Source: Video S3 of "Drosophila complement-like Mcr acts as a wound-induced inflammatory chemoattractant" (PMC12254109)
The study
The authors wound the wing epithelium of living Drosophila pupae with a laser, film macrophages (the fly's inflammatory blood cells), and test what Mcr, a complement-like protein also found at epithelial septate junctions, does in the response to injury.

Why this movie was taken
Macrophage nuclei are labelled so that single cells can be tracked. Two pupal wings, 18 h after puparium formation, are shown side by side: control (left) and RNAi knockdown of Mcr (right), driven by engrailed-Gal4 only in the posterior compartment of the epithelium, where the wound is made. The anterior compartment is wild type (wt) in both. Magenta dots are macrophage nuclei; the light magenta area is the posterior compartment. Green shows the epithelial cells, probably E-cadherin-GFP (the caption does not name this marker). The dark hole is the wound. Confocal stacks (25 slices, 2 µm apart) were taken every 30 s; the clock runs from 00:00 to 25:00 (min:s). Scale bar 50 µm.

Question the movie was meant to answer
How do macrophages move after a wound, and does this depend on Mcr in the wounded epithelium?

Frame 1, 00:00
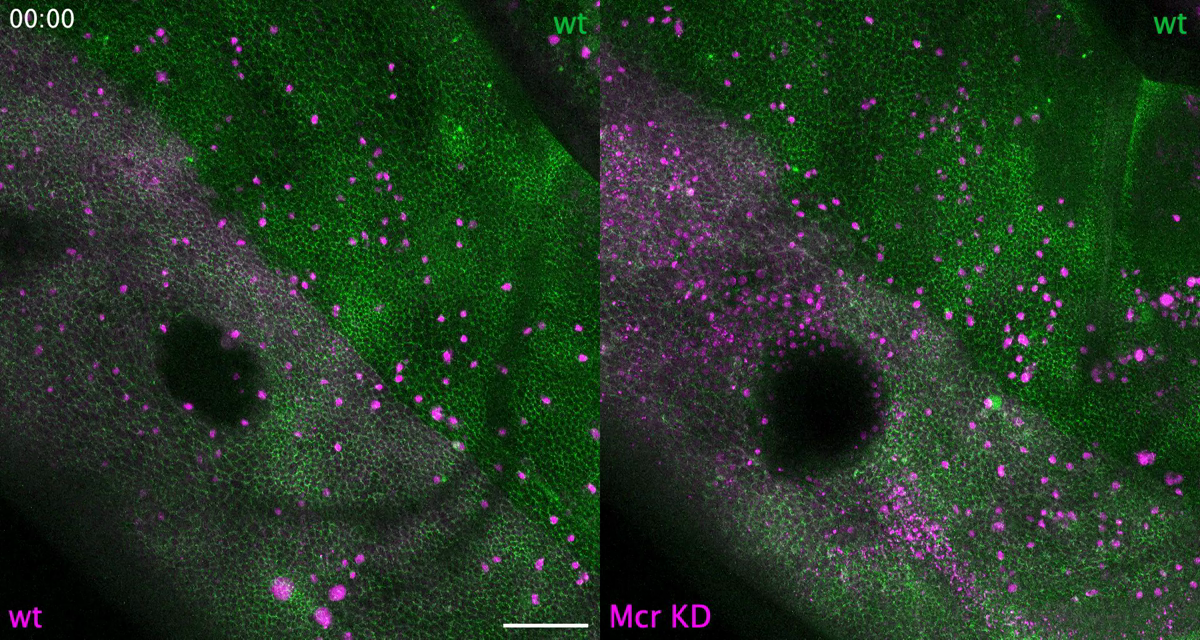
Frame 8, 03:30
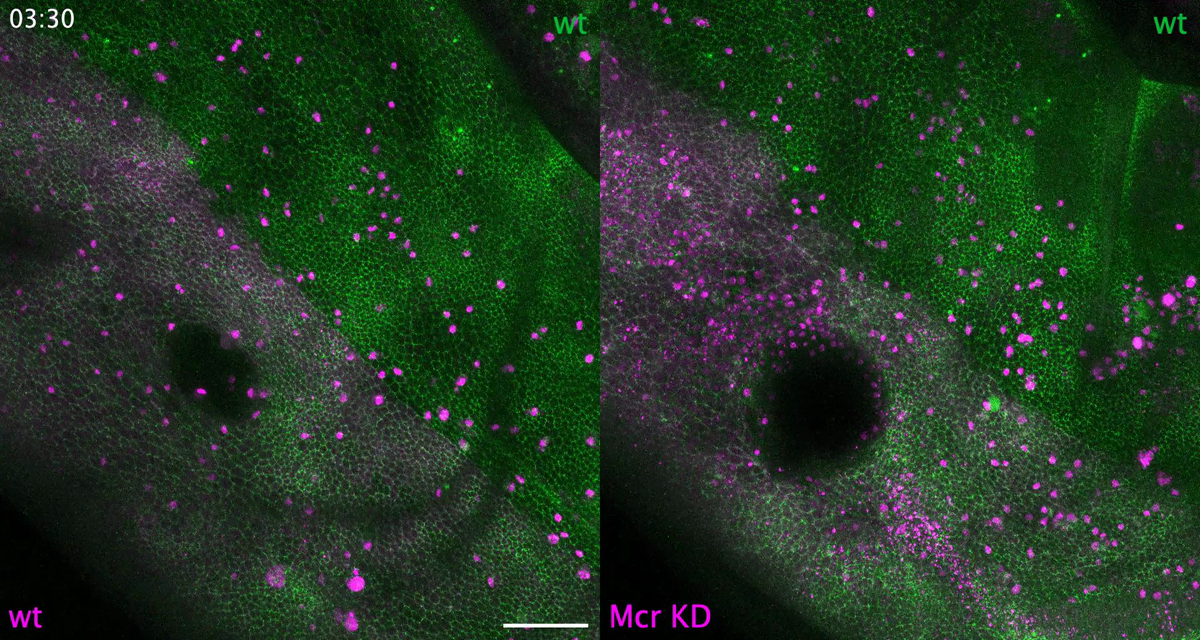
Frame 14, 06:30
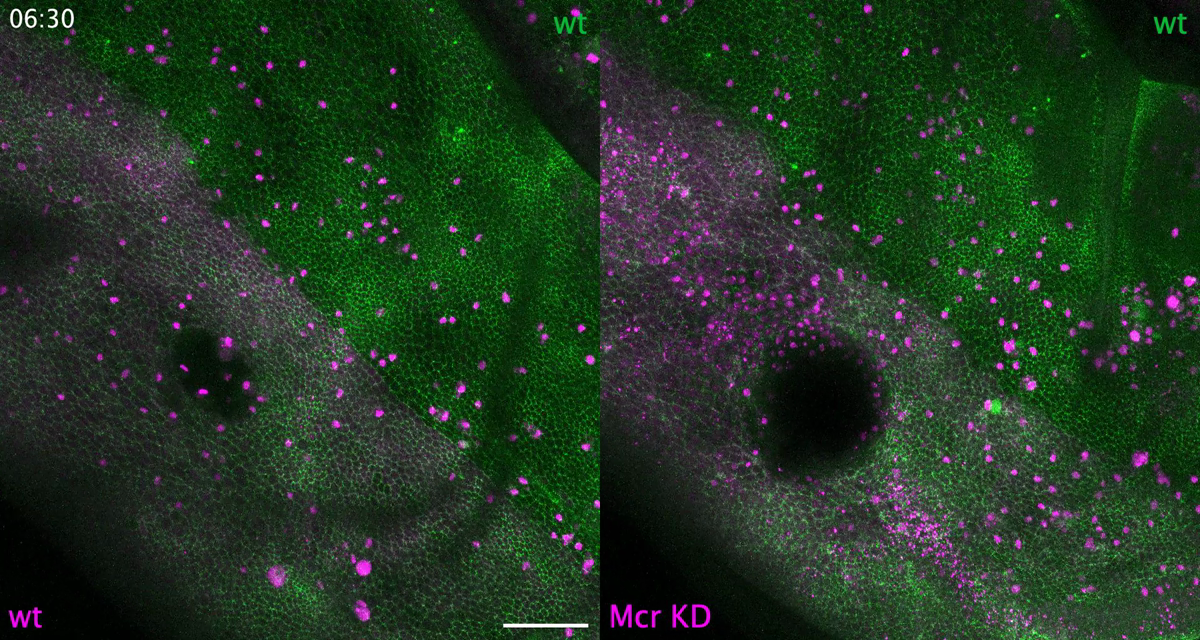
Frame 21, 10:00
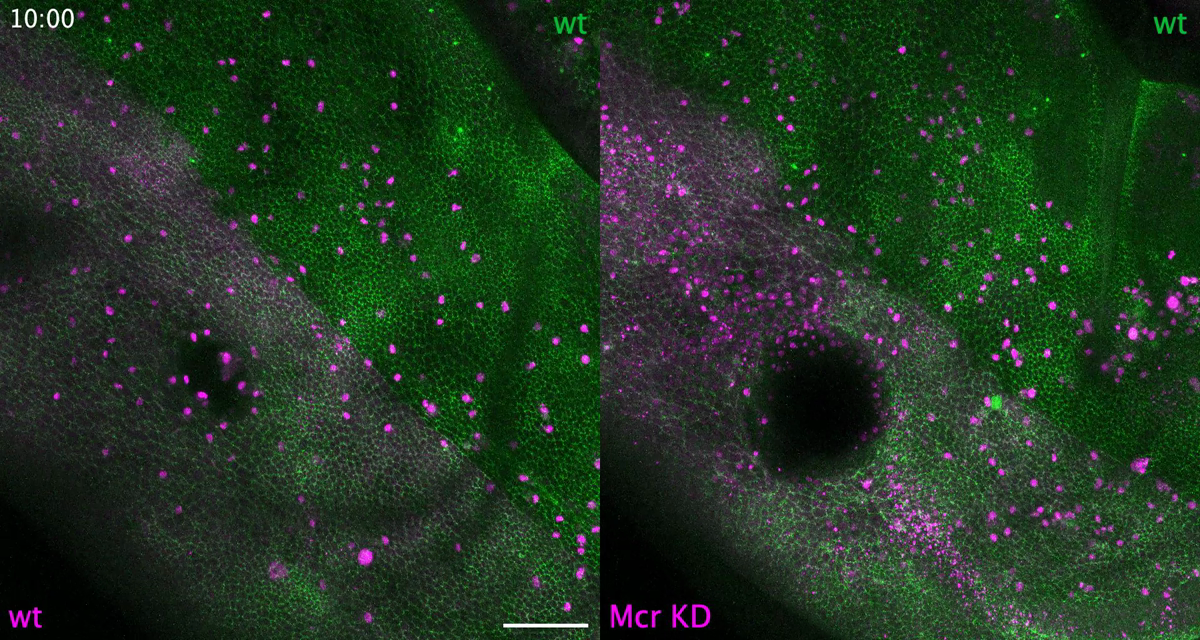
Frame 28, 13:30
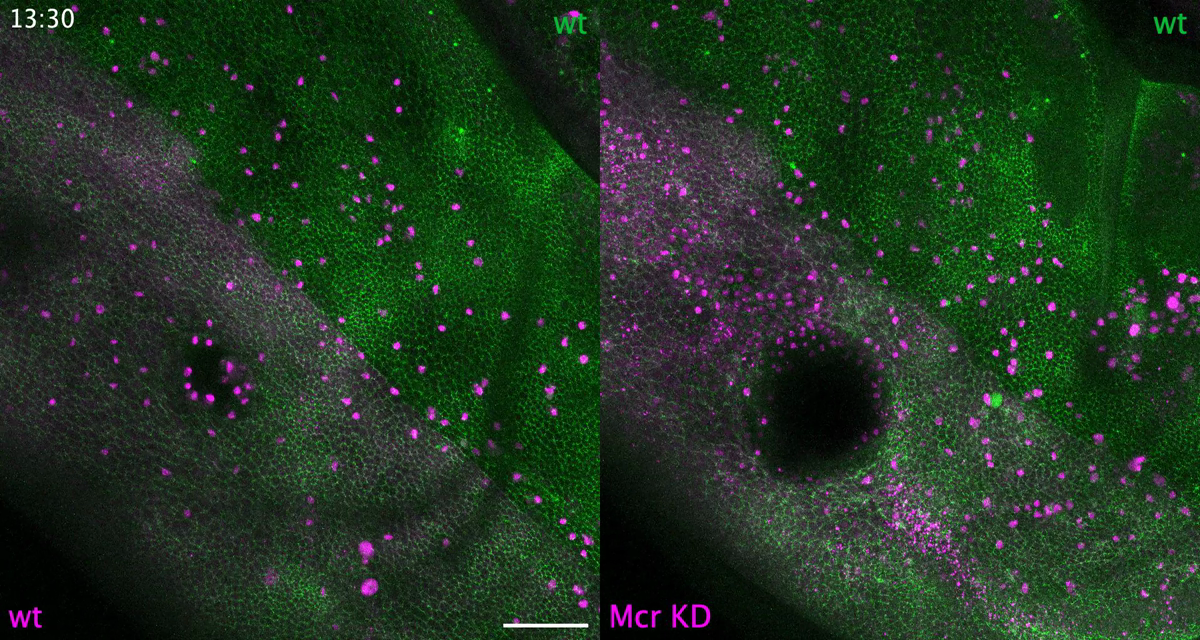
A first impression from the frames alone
The Mcr-knockdown epithelium does not start to close its wound, while the control closes fastest in the first 13 min. Frames: the control gap loses half to two-thirds of its area by about 13:30. The knockdown gap stays open and, by earlier notes, widens slightly over 25 min. The background asks about macrophages, not repair. Inference: loss of Mcr may weaken the contractile or protrusive edge of the epithelium, or missing macrophages may slow closure. A failing edge could also fail to make the attractant, giving both defects one epithelial cause. The larger starting wound is a serious alternative.

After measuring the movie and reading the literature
Two wounds in Mcr-depleted wings stayed open
In the two filmed fly wings where a wound lay wholly inside tissue lacking the complement-like protein Mcr, the wound was no smaller after 20-25 minutes while the paired normal wounds shrank by about two-thirds, but one of the two did start to contract, and a wound only half-bordered by depleted tissue closed.

What counts against a strong claim comes first. Only two independent films show a wound wholly inside Mcr-depleted tissue. In one of them (Video S1) the tissue does contract after an early gape, by 8.4 um between 2 and 20 min, against 7.1 um in its control. Some wild-type wounds in the supplement also shrink little (Fig S3B; Fig S5A). A wound half-bordered by depleted tissue closes.

Within those limits the observation is right. In the main movie the control gap loses two-thirds of its area in 13.5 min and then stalls; the knockdown gap does not shrink in 25 min. Texture tracking, which ignores how dark the hole is, agrees: 6.7 um inward in control, about zero in knockdown. Across films, 2 of 2 wholly depleted wounds end no smaller and 3 of 3 independent control wounds shrink. 'Does not start to close' is true of 1 of 2.

The bigger starting wound is not a sufficient reason. In Video S1 the wounds begin nearly equal; the control loses 62%, while the knockdown gapes by 26% and ends where it began. Video S2 is not extra evidence, since it reuses the main recordings. Its single Nrx-IV and cora wounds shrink.

The mechanism is untested. In the half wound of Video S4 the depleted side advances 8.0 um and the wild-type side 10.6 um after drift removal, so that edge can move or be towed. Nuclei still gather on the wild-type side, so lost attraction need not follow from failed closure. Missing macrophages can slow repair in this tissue, but closure here begins before many arrive. I find a different fresh wound, deeper or more gaping, slightly likelier (35%): both wholly depleted wounds are almost black inside from the first frame. Depth was not measured, and Methods give no laser setting per genotype. Chance or chosen examples get 25%, an edge-intrinsic need 20%, macrophage absence 15%.

The paper draws these outlines without plotting area. A review reports that other septate-junction mutants fail to close embryonic wounds, with Mcr absent from its list. What is left as new is small: a measured lack of net closure in two Mcr-depleted pupal wounds, and not in one half-depleted wound. Measuring gap area in all existing recordings would be the cheapest decisive test.

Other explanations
(1) The KD edge itself cannot contract or protrude (first reader), about 20%. For: other septate-junction mutants often fail to close embryonic wounds; main KD wing, no inward movement. Against: half-KD wound, KD side moves in 8.3 versus 10.3 um on the wt side (8.0 versus 10.6 after removing mean drift; n = 1 wing) and the gap falls 65%; S1 KD contracts late; Fig S2A McrEY07421 embryo wound is small by 25 min (n = 1 image series). A wt half could tow the KD half and allele strength is unchecked.
(2) Missing macrophages, about 15%. For: immune-ablated pupal wing wounds heal more slowly, with almost no cell migration for 40 min. Against: control gap is down 28% at 04:00 with few nuclei there; the half-KD gap is down 36% by 06:30, before nuclei enter it at about 17:00.
(3) Chance, or choice of example wings, about 25%: n = 2 KD movies, and slow wt wounds exist.
(4) Larger starting wound alone, about 5%: a 49-um-radius control and a 35-um half wound close.
(5) One cause for lost closure and lost attraction: weakened, as the S4 KD side advances while nuclei gather on the wt side.
(6) General septate-junction loss: weakened, cora gap -63% by 10:00; Nrx-IV shrinks too but nuclei and hairs cross it; n = 1 each.
Tests needed but impossible here: area in all recordings, z-depth of fresh wounds, myosin at the edge, KD with macrophages ablated.

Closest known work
Nearest opened: PMC8006247 (passages), a review reporting that Carvalho et al. 2018 found frequent failure to close embryonic wounds in ten septate-junction mutants. Same: septate-junction genes and wound closure. Differs: embryo; Mcr is not in its list. Carvalho 2018 was not found in the search and not opened. PMC9553006 (passages): Mcr, Nrx-IV and cora mutants slow or arrest late dorsal closure but start normally; developmental closure, not a wound. PMC11449448 (passages): pupal wing wounds heal more slowly after immune-cell ablation; same tissue, smaller wounds (200-1100 um2), no Mcr. PMC12254109 (source): outlines only. Left as new: measured lack of net closure in two Mcr-KD pupal wing wounds, and its absence in one half-KD wound.

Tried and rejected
Video S2 as a replicate: rejected, same recordings. Size alone: argued against by near-matched S1 wounds. Threshold artefact: rejected by texture flow. 'Never starts' as a general claim: dropped, S1 KD contracts late. Fixed-centre sector radii exaggerated the KD-side advance through drift and were not used. Late cora and Nrx-IV areas were not used. Flow on the Nrx-IV and cora panels was attempted but returned no output, so it remains untested.

